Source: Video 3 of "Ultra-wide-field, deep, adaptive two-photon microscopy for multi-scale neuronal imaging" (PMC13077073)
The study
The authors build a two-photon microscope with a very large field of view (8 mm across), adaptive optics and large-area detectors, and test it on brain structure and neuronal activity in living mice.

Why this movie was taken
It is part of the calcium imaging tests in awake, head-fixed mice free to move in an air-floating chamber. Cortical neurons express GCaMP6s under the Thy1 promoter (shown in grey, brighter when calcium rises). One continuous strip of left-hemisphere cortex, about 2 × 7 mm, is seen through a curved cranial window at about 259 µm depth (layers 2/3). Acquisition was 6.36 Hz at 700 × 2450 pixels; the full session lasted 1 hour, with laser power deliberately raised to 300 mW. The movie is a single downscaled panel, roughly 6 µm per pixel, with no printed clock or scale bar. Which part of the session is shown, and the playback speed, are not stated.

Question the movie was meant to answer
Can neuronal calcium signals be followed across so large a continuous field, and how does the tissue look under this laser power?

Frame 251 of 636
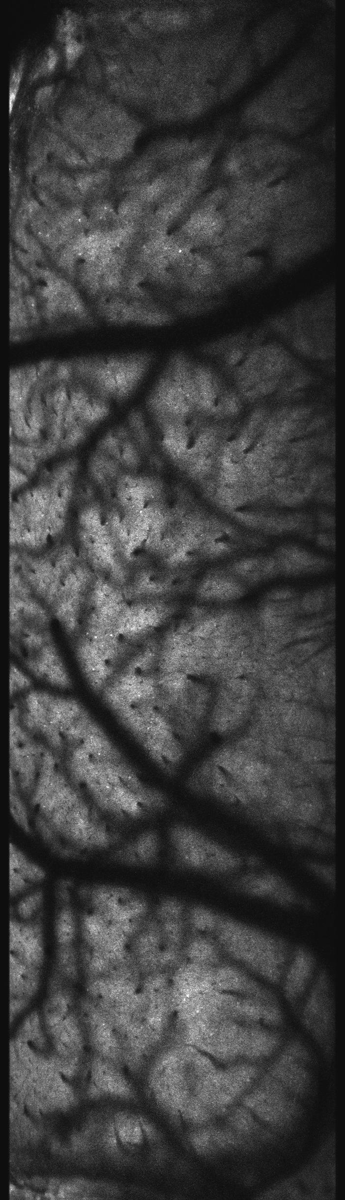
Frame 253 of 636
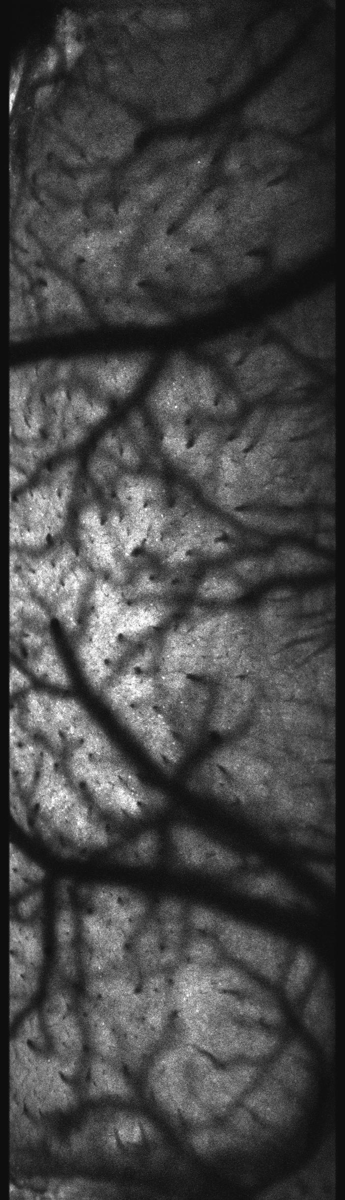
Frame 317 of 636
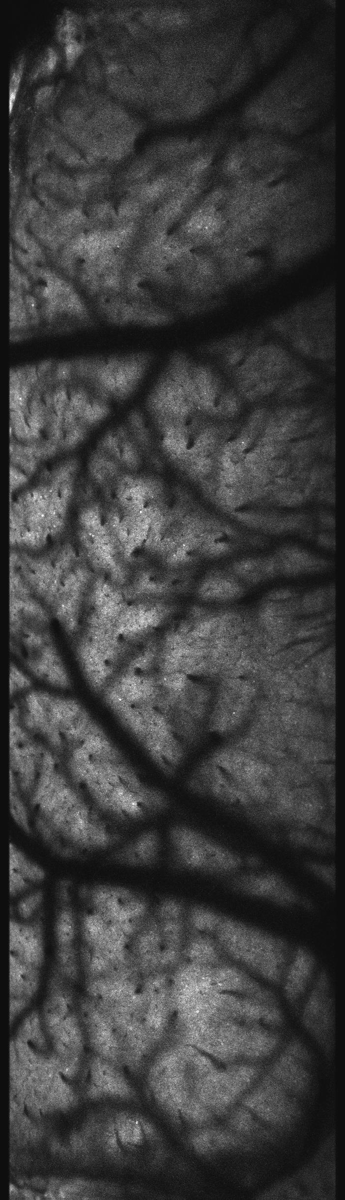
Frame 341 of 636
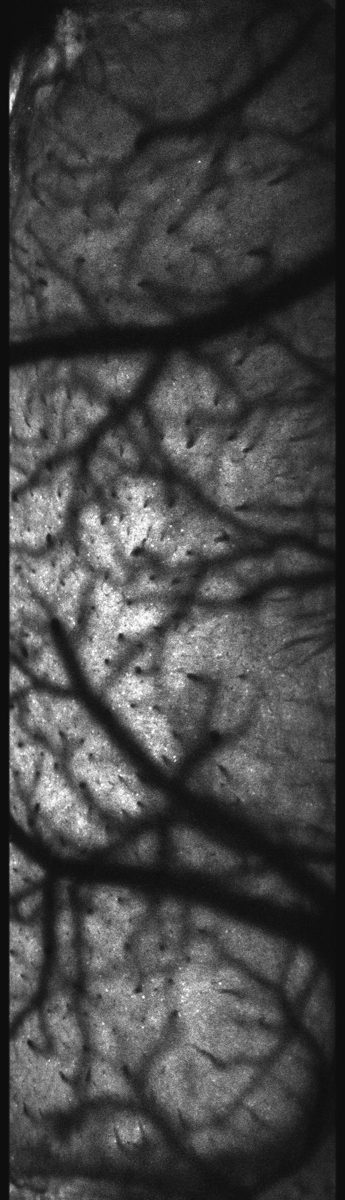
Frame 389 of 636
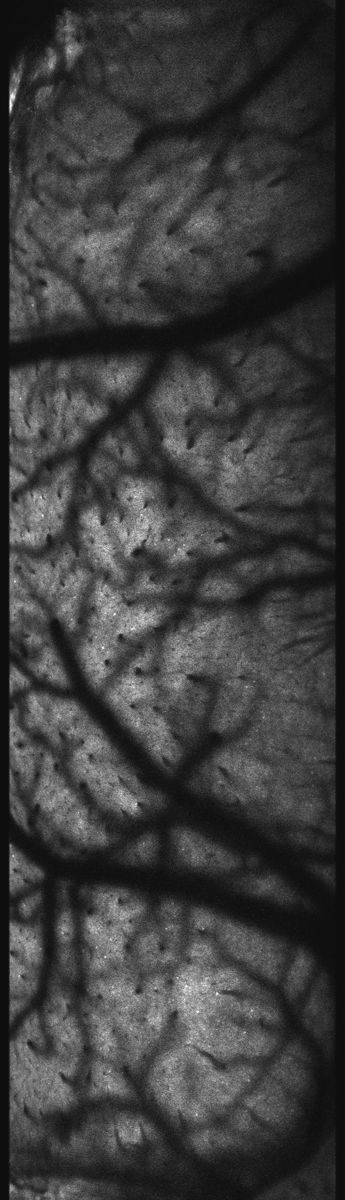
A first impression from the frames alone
Central and outer cortex often exchange activity, but outer bouts can start and stop without the centre. Seen: at several central surge onsets (251 to 253, 341, 407 to 409) central neuropil jumps by about a third while outer neuropil dims by up to about a tenth and its lit cells fade. Outer bouts fall mostly in central lulls (251, 407, 475, 635). Yet surges at 199, 567 and 585 show no clear outer dimming, and from 597 to 635 several outer bouts come and go within one central lull. Inference: the areas may be loosely coupled, through competing inputs or a brain-state shift, rather than forming a strict switch. The opposite signs disfavour a uniform laser change. Blood volume changes could still contribute to the diffuse dimming.

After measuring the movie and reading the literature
One motor-cortex patch dims when its surroundings light up
In one movie of one mouse, a patch at the front outer part of the imaged cortex (probably front motor cortex) usually dims as the surrounding cortex lights up, and 16 of its 18 bright bouts begin while the rest is quiet.

The first reader saw an outer region of cortex that seemed to trade activity with the centre. The brightness pattern is real in this one movie, but it is narrower than described, and the sudden switch at onset is not shown in cells.

The tests that would settle it cannot be run here: there is no aligned speed trace or behaviour video, no blood or focus control and no second mouse. Averaged over all 109 patch cell candidates, activity fell at only 6 of 10 surge onsets. Random spots in the patch also had more events in lulls, at about a tenth of the cell rate. Regressing out image displacement halves the patch-centre correlation, from -0.57 to -0.29.

What remains is as follows. One lateral-anterior patch, in front of the upper transverse vessel, opposes the centre. Medial tissue in the same rows and posterior cortex rise with the centre. Patch glow fell at 9 of 10 onsets, four of them by under 2%. The surge at 199 does dim it, contrary to the reader. Of 18 patch bouts, 16 began in central lulls, four of them in the last lull. Divided by local brightness, patch cells had 1.9 times as many events in lulls as in surges, above every time shift (maximum 1.7), whereas centre, posterior and medial-anterior cells did the reverse. The patch is mixed: about 43 of 109 cells oppose the centre and about 24 follow it.

I read this as an area-specific change with behaviour: most of the strip active in probable running, this patch active mainly in pauses. I give about 60% that the slow difference is neuronal; movement or blood may make much of the fast dimming. Loose coupling fits better than a strict switch, and competing inputs are untested. By eye from Fig. 5c, the patch lies mainly in lateral anterior MOp.

The paper does not report it. In Fig. 4c, five anterior example cells look less tied to speed, and Fig. 5d's colour scale starts at zero, so negative pairs would be hidden. None of three other movies shows such a patch; none clearly covers it, and an anterior deep site in Video 6 follows the rest.

The nearest paper opened, PMC11136495, has walk-negative cells intermingled across all areas. A bounded patch with net reversal is what is left as new, in one mouse. Eight layer 2/3 cells in PMC4451462 did not change rate with movement, which does not support it.

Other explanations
1. Axial movement or focus change of the curved field (about 25% as main cause of the dimming). FOR: displacement correlates with centre (r 0.66) and patch (r -0.45), patch sharpness tracks patch glow (r 0.77), regression halves the patch-centre r; all-cell mean falls at only 6 of 10 onsets; random positions also favour lulls. AGAINST: displacement is probably itself a running readout, so regression over-corrects; patch cells seem to fire more in lulls after dividing by local brightness. No z-stack, so not settled.
2. Blood volume (about 10% as main cause). FOR: no haemodynamic correction. AGAINST: most of the drop is in the first kept frames, neighbouring tissue brightens, cell events reverse. A red or isosbestic channel is missing, so not testable.
3. Laser, gain, detector droop or display scaling (under 2%). AGAINST: opposite sign in the same rows; border stays at 14; no duplicated frames, negligible saturation after the start.
4. A separate behaviour in pauses (grooming, paw, face) driving the patch. FOR: several bouts in one lull. Needs video of the animal; not available. A form of the best explanation.
5. Reciprocal inhibition between areas: not tested; the weak graded relation within states gives little support.

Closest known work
NEAREST, passages read: PMC11136495, two-photon mesoscope; cells positively and negatively correlated with walking occur in every imaged area, intermingled, some active between walks. Same: walk-negative cells. Left as possibly new: a bounded patch whose net glow and event rate reverse.
PMC4451462 (passages read): forelimb M1 layer 5B has 17 of 45 movement-suppressed neurons; its 8 layer 2/3 cells did not change rate, which does not support a layer 2/3 reversal. Differs: depth, no areal map.
PMC5883328 (passages read): voltage imaging; running depolarises limb sensorimotor cortex and hyperpolarises barrel cortex and LM. Same: opposite signs between areas. Differs: area and signal.
PMC10120783 (passages read): wide-field calcium in walking; no such patch in the passages read.
PMC13252553 (passages read): increases throughout dorsal cortex with locomotion, which does not support a negative patch.
PMC9201596: tried, not available. Dombeck et al. 2009 (motor cortex clusters in moving mice): recalled and cited in PMC4451462, not opened, so earlier description there is not excluded.

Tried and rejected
Whole anterior strip as 'outer': r only about -0.1 to -0.2, because it mixes the patch with medial tissue that rises. Posterior cortex as 'outer': rejected, r +0.81 to +0.86. Cell traces by subtraction only: replaced by local division, which lowers the negative share from 49% to 40%. Active-cell fractions of patch vs centre: -0.05, against a full exchange between cell populations. Onset-locked mean of all patch cells: falls in 6 of 10 only, so no cell-level onset claim is kept. The onset drop for the 43 negative cells (10 of 10) is circular, since they were chosen by sign, and is not used. Playback speed: 636 frames equals 100 s at 6.36 Hz and also 1 h at every 36th frame; transients look too short for GCaMP6s at real time, so intervals are left in frames. Video 2 corner as a repeat: rejected as window edge. Tests that the claim needs and that cannot be run here: aligned speed and behaviour video, haemodynamic channel, z-stack, full-resolution soma traces, atlas registration, second animal.

